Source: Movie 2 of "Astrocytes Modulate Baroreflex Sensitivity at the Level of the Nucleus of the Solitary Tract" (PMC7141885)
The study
The authors image astrocytes of the nucleus of the solitary tract (NTS), a dorsal brainstem area receiving sensory input from the heart and blood vessels, in living rats. They test which transmitter receptors are involved in astrocyte calcium signalling and whether astrocytes influence the baroreflex.

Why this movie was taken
It is the drug-treated counterpart of a control recording (Movie 1). A male Sprague-Dawley rat received a viral vector expressing the calcium sensor GCaMP6f in astrocytes (GFAP promoter; brighter when calcium rises). About 4 weeks later, under α-chloralose anaesthesia, neuromuscular blockade and artificial ventilation, the exposed dorsal brainstem surface was filmed through a low-power fluorescence microscope. The central end of the vagus nerve was stimulated electrically (5 s, 5 Hz, 0.8 mA, 10 ms pulses), 10 min after intravenous ketanserin (300 μg/kg), a 5-HT2A receptor antagonist. Single panel; first and last frames are greyscale; the dashed line outlines the fourth ventricle (4V). No clock, scale bar or stimulus marker is visible in those frames; frame interval not stated.

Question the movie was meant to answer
With ketanserin present, does GCaMP6 fluorescence change around vagus nerve stimulation and, if so, where, when and how strongly?

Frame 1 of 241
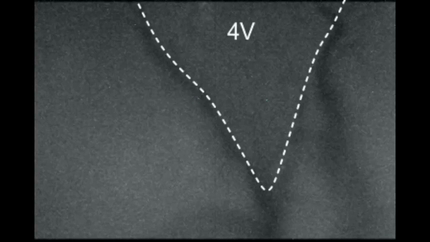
The astrocytes of the dorsal brainstem appear here as a dim, diffuse sheet of GCaMP6f fluorescence flanking the fourth ventricle, whose tapering tip probably marks its caudal end, the calamus scriptorius. Other rat studies reach the baroreflex part of the NTS about 0.5 mm rostral and 0.5 mm lateral to that point and 0.5 mm deep [PMC6144441], so it should lie beside the ventricle rather than at the tip itself. Vagal afferents carry signals from the heart, vessels and other viscera into the NTS and excite its neurons, mainly through glutamate. Astrocytes sit around these synapses, and in NTS slices they answer afferent glutamate through AMPA receptors and calcium-induced calcium release [PMC7378570]. Serotonin, from the afferents themselves or from other local terminals, could also reach 5-HT2A receptors, which in other cells act through Gq and IP3 to release calcium from the endoplasmic reticulum. Calcium-activated astrocytes may in turn tune reflex transmission.

Stimulating the vagus will drive this input directly, while ketanserin, already circulating, blocks 5-HT2A receptors. A lost or weakened response, compared with the control, would implicate those receptors; a preserved one would point to other transmitters.

No discrete bright focus stands out. The smooth glow, somewhat stronger beside the ventricle, cannot be read as resting calcium, because sensor expression and illumination shape it too, and single astrocytes are unresolved. The dark bands along the ventricular margins are probably vessels or surface folds, not silent astrocytes.

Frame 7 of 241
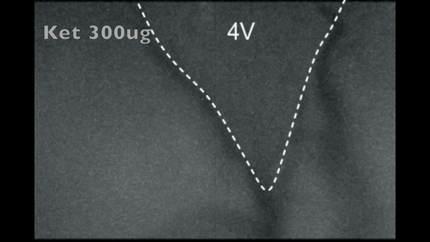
The NTS astrocytes give no sign of a calcium rise over this interval: no focus or spreading wave appears beside the ventricle or around its tip. The smooth glow itself adds nothing to this, because its grain is the same from frame to frame; it is a still picture of the tissue that shows anatomy, not calcium over time. The caption naming ketanserin fades in here, but it labels the condition rather than the moment of injection. The drug was given about 10 minutes before stimulation, so these cells are already exposed to it, and no acute drug effect should be read from this stretch.

The absence of marked change suggests that no large, synchronous calcium release is under way across the astrocyte population. Small events in single cells or fine processes could still be occurring, since they would be averaged away at this magnification. Without a stimulus marker, the quiet probably reflects the period before vagal stimulation, so it cannot yet count as evidence that blocking 5-HT2A receptors suppresses a response.

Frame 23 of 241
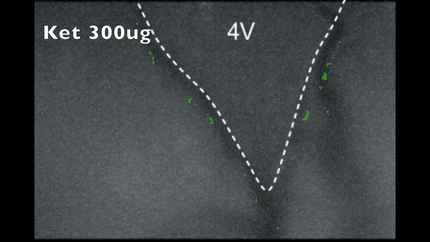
A few small spots flanking the fourth ventricle now pass what is probably a threshold for fluorescence increase over baseline, while most of the astrocyte field stays at rest. The spots were virtually absent until just before this frame, then appeared nearly together on both sides of the ventricle, with a few near its tip.

If this is calcium, a few astrocytes near the medial NTS may be starting to respond, perhaps to glutamate or another transmitter that ketanserin does not block. Their pattern argues for caution, though: the spots are thin and follow the dark margins, where a slight brainstem shift with ventilation or pulse, or a change in vessel diameter, would also raise the local signal. The broader tissue beside the ventricle's tip does not visibly brighten.

A calcium response should persist and spread into that tissue; movement should fade or recur rhythmically. Without a stimulus marker, these spots cannot yet be tied to vagal input.

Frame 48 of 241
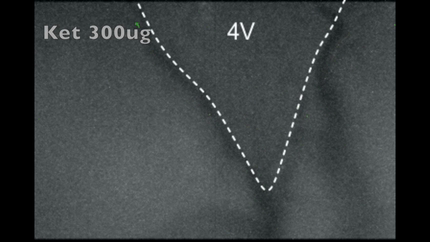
The astrocytes do not build on the earlier spots: the field returns to near baseline, with no calcium rise spreading into the tissue beside the ventricle's tip, where the NTS probably lies. The spots vanish almost together, a few weaker ones return along one ventricular margin and near the tip, and these fade too, leaving little more than one small spot beside the rostral part of the opposite margin.

This weakens the idea that astrocytes were starting a response to vagal input. Signal that comes and goes at similar sites along dark edges fits small tissue shifts or changes in vessel diameter better; neuromuscular blockade does not stop motion from the ventilator or pulse. Brief calcium events in a few perivascular astrocytes remain possible, and without the frame interval a ventilatory rhythm cannot be tested. Stimulation may not have begun, so this quiet still cannot be credited to 5-HT2A blockade.

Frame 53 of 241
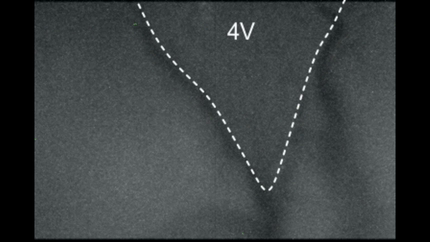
The NTS astrocytes show no calcium rise across the population: no point beside the ventricle's tip or in the wider tissue passes the display threshold for a GCaMP6f increase. The spot beside the rostral ventricular margin disappears and then returns fainter, while a few pinpoint signals along both margins come and go without growing or spreading into neighbouring tissue.

These signals change in steps, once every three frames, so each step is probably one camera image, and the signals are probably noise or slight tissue movement crossing the threshold. Astrocyte calcium events driven by IP3 usually last for seconds in other preparations, but the unknown frame interval prevents a direct comparison.

The ketanserin caption fades out, but this does not mean the drug has washed out; 5-HT2A receptors should remain blocked. With no sign yet that vagal stimulation has begun, this still reads as baseline rather than a suppressed response.

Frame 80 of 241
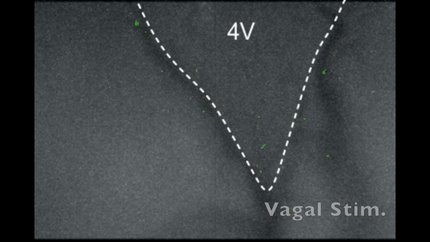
Vagal stimulation is now marked, so afferent volleys should be starting to release glutamate and other transmitters in the NTS, but its astrocytes show no broad calcium rise yet: no point in the open tissue lateral to the ventricle passes threshold. The field falls almost silent, then two or three points appear shortly before the caption begins to fade in at frame 77, and about a dozen more are present when it shows.

These points are scattered along both margins and within the ventricular outline, and the brightest sits at the rostral margin, where signal flickered before stimulation. That fits noise or slight tissue movement better than release confined to NTS astrocytes, although a few cells beneath the ventricular floor could be responding.

The caption confirms the earlier stretch as baseline, so the spots I tentatively linked to vagal input at frame 23 came before it. Receptor-driven astrocyte calcium often lags its stimulus by seconds in other preparations, so it is too early to credit 5-HT2A blockade.

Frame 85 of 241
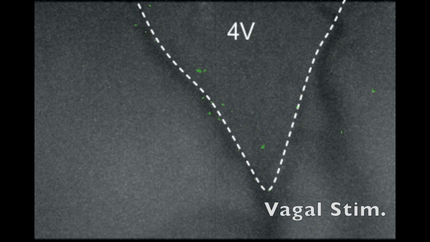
The NTS astrocytes still show no population calcium response to vagal input: nothing passes threshold in the open tissue lateral and caudolateral to the ventricle while the stimulation caption brightens. The interval holds only two distinct camera images, with one abrupt change between them, so it samples very little of the response time.

At that step, the rostral signal on one margin shrinks and the one beside the opposite margin disappears, while a small cluster strengthens just inside the ventricular outline and a few points appear along the nearby margin. This exchange of sites fits noise or slight tissue movement better than calcium spreading between coupled astrocytes. A spot inside the outline near the tip and another in lateral tissue on the opposite side persist through the step, so brief local calcium rises remain possible, but neither spreads. Glutamate release may already be under way, yet slower Gq–IP3 signalling could still follow, so suppression by ketanserin remains unproven.

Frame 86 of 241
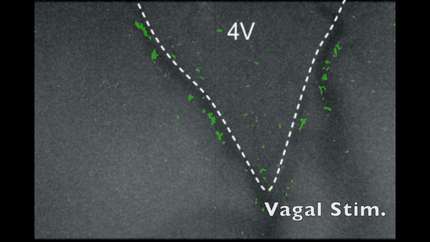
The NTS astrocytes still show no broad calcium rise, although a signal several times larger than the earlier flicker now appears abruptly along both ventricular margins. Irregular patches line the dark bands, with scattered points inside the ventricular outline and around its tip, while the open tissue lateral to the ventricle stays almost empty.

The onset during marked stimulation could mean that vagal input has begun to raise calcium in some astrocytes along the margins, perhaps through glutamate or another transmitter that ketanserin spares. Yet the patches emerge together in one step rather than spreading from a focus, and they keep to the steep edges of the dark bands. On one side they lie almost entirely on the band's lateral edge, and on the other they do not favour the medial edge, so a simple sideways shift of the brainstem explains them poorly. A slight narrowing of surface vessels, a rostrocaudal shift or a change of focus would do so better, and the vagus could cause any of these by changing heart rate and blood pressure. Persistence and growth into NTS tissue would favour calcium; rapid disappearance would favour movement or vessel change.

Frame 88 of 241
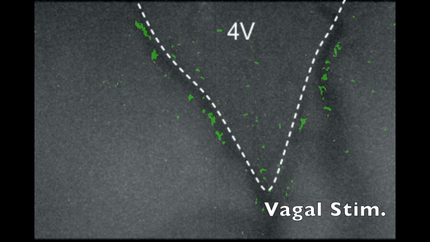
The astrocytes show no new calcium change over this interval: every patch along the ventricular margins, and even the isolated points in the lateral tissue, keeps its place and shape. Because even the pinpoint flicker is frozen, these frames repeat a single camera image, as earlier stretches did. The patches' survival is therefore not the persistence that would favour a calcium rise over tissue movement or vessel change, and both readings of their abrupt appearance stay open.

Vagal afferents may be releasing transmitter throughout, but the movie adds no new sample of how the astrocytes answer. The next distinct image will be more telling: marginal patches that grow into neighbouring NTS tissue would suggest signalling that ketanserin spares, whereas their collapse together would suggest a brief shift of the brainstem or its vessels.

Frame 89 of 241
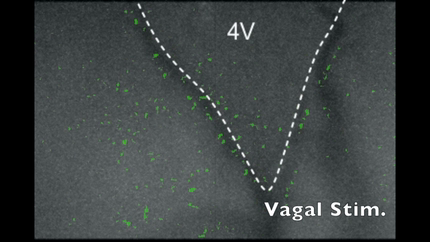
The astrocytes on one side of the brainstem may be starting a weak calcium rise. In this new camera image, dozens of small signals appear together in the tissue lateral and caudolateral to one ventricular margin, away from the dark bands, while the opposite side gains only a few. The large marginal patches meanwhile shrink and break up, which favours a brief tissue shift over sustained calcium for those.

Movement explains the new points less well, because this tissue is smooth, with few edges to shift. A slight, diffuse fluorescence increase could carry random pixels over threshold, so each point need not be an astrocyte. Vagal afferents end mainly in the NTS on their own side, so the asymmetry could reflect the stimulated nerve, though its side is not given and the points extend well beyond the ventricle's tip. Changes in blood flow or focus remain possible. If the rise persists and fills in, ketanserin has not abolished the response; whether it is weakened needs the control.

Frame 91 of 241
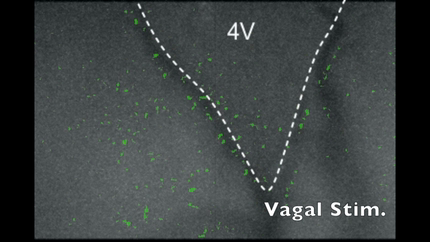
The astrocytes show no further calcium change here: every signal in the lateral and caudolateral tissue, along the ventricular margins and inside the ventricular outline keeps its place and shape. Since even the finest points are frozen, this is the same camera image repeated, so the one-sided signals have not yet passed the test of persistence.

The possible weak rise on that side therefore still rests on a single image. If vagal glutamate or another transmitter that ketanserin spares is raising astrocyte calcium, the next distinct images should bring more signal into the same territory, because release from internal stores usually builds over seconds in other preparations. If the points scatter or vanish, noise, blood flow or a focus shift becomes more likely.

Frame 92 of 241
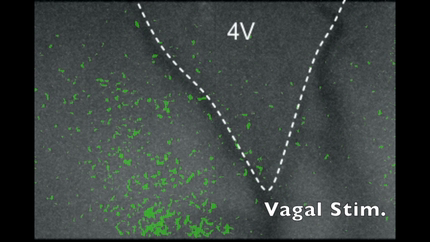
The astrocytes on one side of the brainstem now show what is probably a real, still patchy calcium rise. In this new camera image the signals lateral to the ventricle multiply about sevenfold and merge into solid patches at their caudal end, level with and beyond the ventricle's tip, while the opposite side stays sparse and the marginal patches no longer dominate. The one-sided signal thus passes the test of persistence and growth, and its separation from the dark margins weakens the movement explanation.

Almost all individual points change place between images while the region fills in, as expected if a diffuse rise lifts noisy points over threshold. The control recording of the same field brightens over the same territory on vagal stimulation, which supports afferent-driven astrocytes as the source. Glutamate could drive them despite ketanserin, directly through the AMPA receptors that NTS astrocytes carry [PMC7378570] or through excited neurons, so 5-HT2A blockade has probably not abolished the response. It is weak, though: at the matching point after the caption the control rise already covers more than three times this area, and here the signal stays in the lowest display band. Without a scale bar, astrocytes just outside the NTS may contribute, and a one-sided blood-flow or focus change remains possible.

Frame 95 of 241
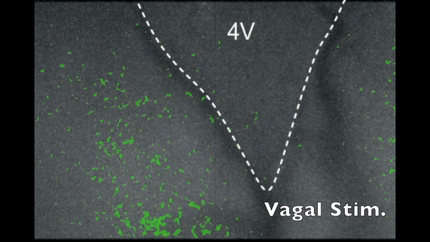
The astrocyte calcium rise on one side of the brainstem holds but does not build: in the one new camera image here, the above-threshold GCaMP6f signals shrink by about a third, most clearly between the ventricular margin and the lateral tissue, while a lateral band and the caudal cluster remain. That cluster has now stayed in place across two distinct images and is reduced only modestly, which supports a local calcium source there over random noise.

A weak population rise sitting close to threshold would fluctuate this way, so one step down does not show that calcium is being cleared into stores or out of the cells. In the control, however, the signal is still climbing at this point, so the ketanserin response turns over sooner. Vagal stimulation is still marked, and transmitter release may be continuing. The tissue immediately beside the ventricle's tip contributes little, but it is nearly silent in the control too, so this does not count against an NTS origin or reveal a drug effect. A few points gather at the far lateral edge of the opposite side, too sparse to call a bilateral response. Blood-flow or focus changes could still contribute.

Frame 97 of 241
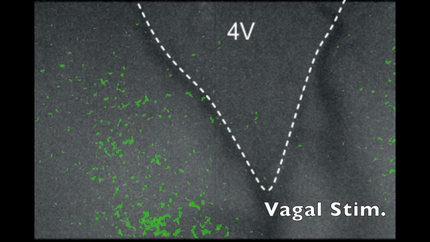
The astrocytes show no new calcium change over this interval: the caudal cluster, the lateral band and even the finest isolated GCaMP6f signals keep their place and shape, so this is almost certainly the image from the last note held on screen. The stillness says nothing about whether calcium is being sustained or cleared, and the thinning already noted still rests on one image.

Vagal afferents may still be releasing transmitter, since the stimulation caption remains, although it may not track the 5 s train exactly. The next distinct image should help: regrowth around the caudal cluster would suggest continuing release from stores through receptors that ketanserin spares, whereas further thinning would suggest a brief, weak rise or a passing change in blood flow or focus.

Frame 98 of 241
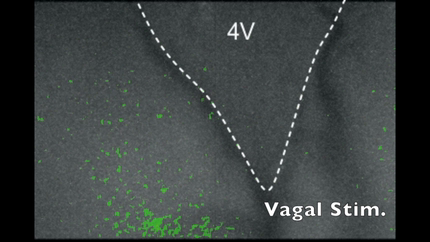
The astrocyte calcium signal on the responding side is contracting onto its caudal cluster. In this new camera image, above-threshold GCaMP6f points in the rostral and lateral tissue roughly halve, and more than half of those left are in new places, while the cluster caudolateral to the ventricle's tip stays and is about as extensive as before. It has now lasted through three distinct images, so it is the best candidate for a sustained local rise, perhaps where astrocytes receive strong transmitter release or express the sensor most. The control response is strongest close by, just rostral to this cluster, which fits the core of one vagally driven territory rather than a separate source.

The second successive thinning suggests that the broader rise was weak and brief, as calcium would look if pumped back into stores, though a passing blood-flow or focus change could do the same. In the control the rise is near its greatest extent at this point, so 5-HT2A receptors may normally help to sustain it. The sparse points at the opposite lateral edge also dwindle, giving no support for a bilateral response.

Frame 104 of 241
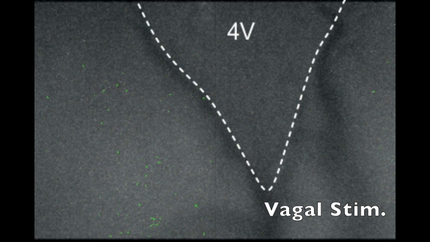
The astrocytes on the responding side lose almost all of their weak calcium signal. Over two new camera images, the caudal cluster first breaks into a smaller core with scattered fragments, then collapses to a few pinpoints, while the lateral tissue falls nearly silent. The cluster, which I called the best candidate for a sustained rise, now looks like the strongest part of a brief one: it outlasted the surrounding points but ended soon after them.

A small diffuse increase sinking below threshold would fade in this order, probably as pumps return calcium to the endoplasmic reticulum or export it. A passing change in blood volume or focus could do so too. The stimulation caption remains, so either the signal faded during continuing input or the caption outlasts the 5 s train.

The control separates clearly here: its astrocyte response still covers about four fifths of its greatest area at this point, whereas this one has fallen to about 3% of its own. The rise under ketanserin is therefore shorter as well as smaller, which fits 5-HT2A receptors boosting or prolonging the calcium signal, although one pair of recordings cannot exclude another cause.

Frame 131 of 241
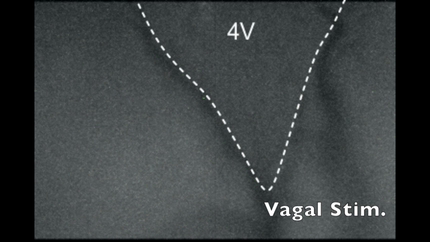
The astrocytes on the responding side make a last faint flicker and then return to baseline. In one camera image a few scattered GCaMP6f signals reappear in the caudal territory, about a tenth of the cluster's greatest extent and mostly at new points, so the collapse in my last note was not quite the end. They are almost gone in the next image, and the field stays nearly silent, with no second rise or spread toward the ventricle's tip.

The flicker is probably the tail of the same small rise, hovering at threshold before pumps restored resting levels, rather than a new release. A patch appears with it at the ventricular margin, where signal flickered before stimulation, so slight movement or a vascular change may have helped to lift it.

The quiet lasts across several images, so it is firmer than the earlier dips. The stimulation caption is still shown, but the control response also fades well before that caption goes, so the caption probably outlasts the effective stimulus. A weaker and briefer response than in the control fits partial 5-HT2A dependence; run-down between trials or an effect of ketanserin on blood pressure could look similar.

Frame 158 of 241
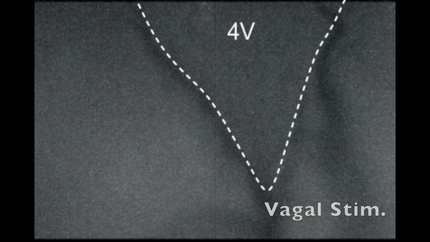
The astrocytes of the dorsal brainstem stay quiet as the marked stimulation period comes to an end: no GCaMP6f increase passes threshold beside the ventricle's tip or in the formerly responding tissue. Two isolated pinpoints, one lateral to the rostral part of the ventricular margin and one along that margin, appear and vanish without growing, so they are no more than the flicker seen before stimulation. The caudal cluster does not return.

The caption is now fading, so the only candidate response sits early in the marked period, with silence through its later part. The control response is over by this stage too, so this late silence is not in itself a drug effect. If the caption follows the 5 s train, astrocytes fell quiet while afferents were still firing in both conditions, perhaps because transmitter release or receptor signalling had run down. If the caption outlasts the train, this is simply recovery. A delayed Gq–IP3 response, which I had left open, now looks less likely.

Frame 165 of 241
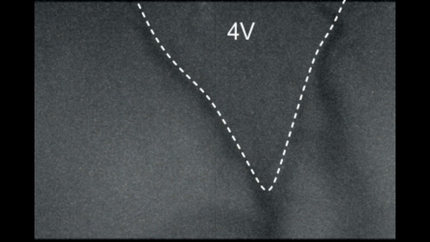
The astrocytes remain quiet as the stimulation caption disappears: no GCaMP6f increase passes threshold beside the ventricle's tip or in the formerly responding tissue, not even as isolated points. No off-response or delayed release from internal stores is visible, although so short a stretch contains only a few distinct camera images.

The fading caption uncovers a strip of tissue just caudal and lateral to the ventricle's tip on the side that did not respond, and its astrocytes show no raised signal now. Lettering could have hidden small responses there during the marked period, so my earlier reading of a one-sided response needs that caveat; rostral to the lettering, that side was visible throughout and stayed sparse.

The astrocytes were already quiet before the caption went, so its removal does not mark a calcium recovery. The quiet is simply a return to rest after the brief, weak response under 5-HT2A blockade.

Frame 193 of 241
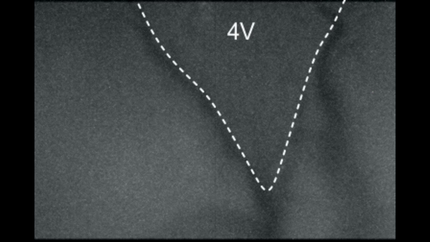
The astrocytes stay at rest after the stimulation caption has gone, with no delayed rise or rebound. No patch of GCaMP6f increase appears beside the ventricle's tip, in the uncovered caudal tissue or where the caudal cluster had been. Only a faint pinpoint in the lateral tissue on the formerly responding side, and later one on the opposite side, reach the display, and neither lasts or spreads.

The stretch is long enough to make a late, population-wide Gq–IP3 response still less likely, although small events in single cells would be averaged away. The marginal flicker common before stimulation is also absent now, perhaps because the tissue is steadier. A slight fall in baseline fluorescence, through bleaching or blood volume, could also hide weak rises, and the unchanging tissue image cannot show whether one occurred. The quiet supports a return to rest and says nothing further about what ketanserin removed.

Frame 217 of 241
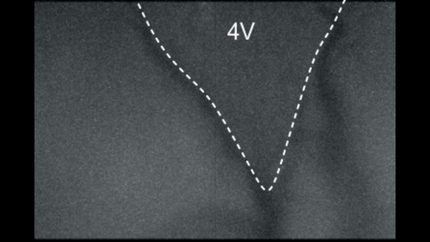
The astrocytes stay at resting calcium. The main signal in this stretch is a brief flicker along the ventricular margins, better explained by tissue movement than by calcium release. A streak and a few small points pass threshold along one dark band, with fainter ones by the opposite band and just caudal to the ventricle's tip; they fill one camera image and are gone by the next. They sit on the lateral edge of one band and mostly on the medial edge of the other, edges facing the same way, as a small shift of the brainstem or its vessels would produce, and no signal appears in the tissue beside them.

Because marginal signals recur well after the marked stimulation, as they did before it, movement or vessel change probably contributed to the patches at frame 86 too. Those were about six times larger, however, and did not share this same-facing pattern, so a vascular or movement effect of the stimulus itself remains possible for them. The flicker also weakens my suggestion that the tissue had become steadier. The caudal cluster, away from those edges, does not return, so it remains the better candidate for a brief response that ketanserin spared.

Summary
Vagal afferents carry cardiovascular and other visceral signals into the NTS, where astrocytes surround their synapses and can answer released transmitter with calcium. Ketanserin should have been blocking 5-HT2A receptors, and probably the Gq–IP3 release they drive, throughout. The smooth tissue image is a still picture, the same in the control recording; only the points drawn over it report a GCaMP6f increase, one camera image every three frames.

Before the stimulation caption, which begins to fade in at frame 77, the astrocytes showed no population rise, only flicker along the ventricular margins that best fits small tissue or vessel movements. Larger marginal patches arose at frame 86. From frame 89, weak GCaMP6f signals appeared in the tissue lateral to the ventricle, mainly on one side, and were most extensive at frames 92–94. They thinned at frames 95–100, leaving a caudal cluster that nearly vanished by frame 104, flickered faintly at 107 and was almost gone by 110. The tissue was quiet when the caption faded (frames 154–165) and afterwards, except for marginal flicker at frames 203–205. The likeliest reading is a brief, weak calcium rise, probably ended by calcium pumping. Frame numbers cannot be converted to seconds.

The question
Yes, fluorescence changed with ketanserin present, but weakly and briefly. A patchy rise followed the stimulation caption (frames 89–103, largest at 92–94), mostly lateral and caudolateral to the ventricle on one side, and never left the lowest display band.

The control (Movie 1) shows the same field with the same caption timing, and a rise starting at the same point over the same side. There it reached the highest display bands, stayed near its greatest area over frames 95–103 and faded by about frame 119. The largest area under ketanserin was about 17% of the control's, and the area summed over the response about 10%. At frame 104 the ketanserin signal had fallen to 3% of its own peak area while the control held about 80%. Vagally evoked astrocyte signalling was therefore strongly reduced and shortened, but not abolished, which fits a major 5-HT2A contribution with a residue that could be glutamate acting on astrocyte AMPA receptors [PMC7378570].

These are areas above a display threshold, not fluorescence amplitudes, and they come from one pair of recordings. Run-down between trials, or ketanserin acting on blood pressure or on neurons, could contribute. Exact stimulus timing is missing.

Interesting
1. The rise was strongly one-sided, and so was the control's, so the asymmetry is not a drug effect. Vagal afferents project more strongly to the NTS on their own side in rats [PMC10540305], so it probably reflects the stimulated nerve; uneven sensor expression could also produce it, and the caption hid part of the opposite caudal side. Confidence: high for the asymmetry, low to moderate for its cause. Test: stimulate each vagus in turn without an overlay and map expression by histology.

2. The caudolateral cluster outlasted its surroundings (frames 92–103). It lies within the control's responding territory, just caudal to its strongest part, so it is probably what remains above threshold of one weakened response rather than a separate source. Tissue right beside the ventricle's tip was nearly silent in both recordings. Confidence: moderate. Test: repeat the trials with two-photon imaging and histological registration, then add glutamate receptor antagonists to ketanserin.

3. Marginal signals appeared before stimulation, at frame 86 and again at frames 203–205, always along the steep edges of the dark bands; the control shows marginal streaks during its response too. The late ones lie on edges facing the same way, as a small shift would give, but those at frame 86 do not, so vessel narrowing or a focus change is as likely there. Perivascular astrocyte calcium is possible. Confidence: fairly high for a non-calcium contribution, low for its kind. Test: co-express a calcium-insensitive fluorophore, label vessels, and record ventilation and blood pressure.

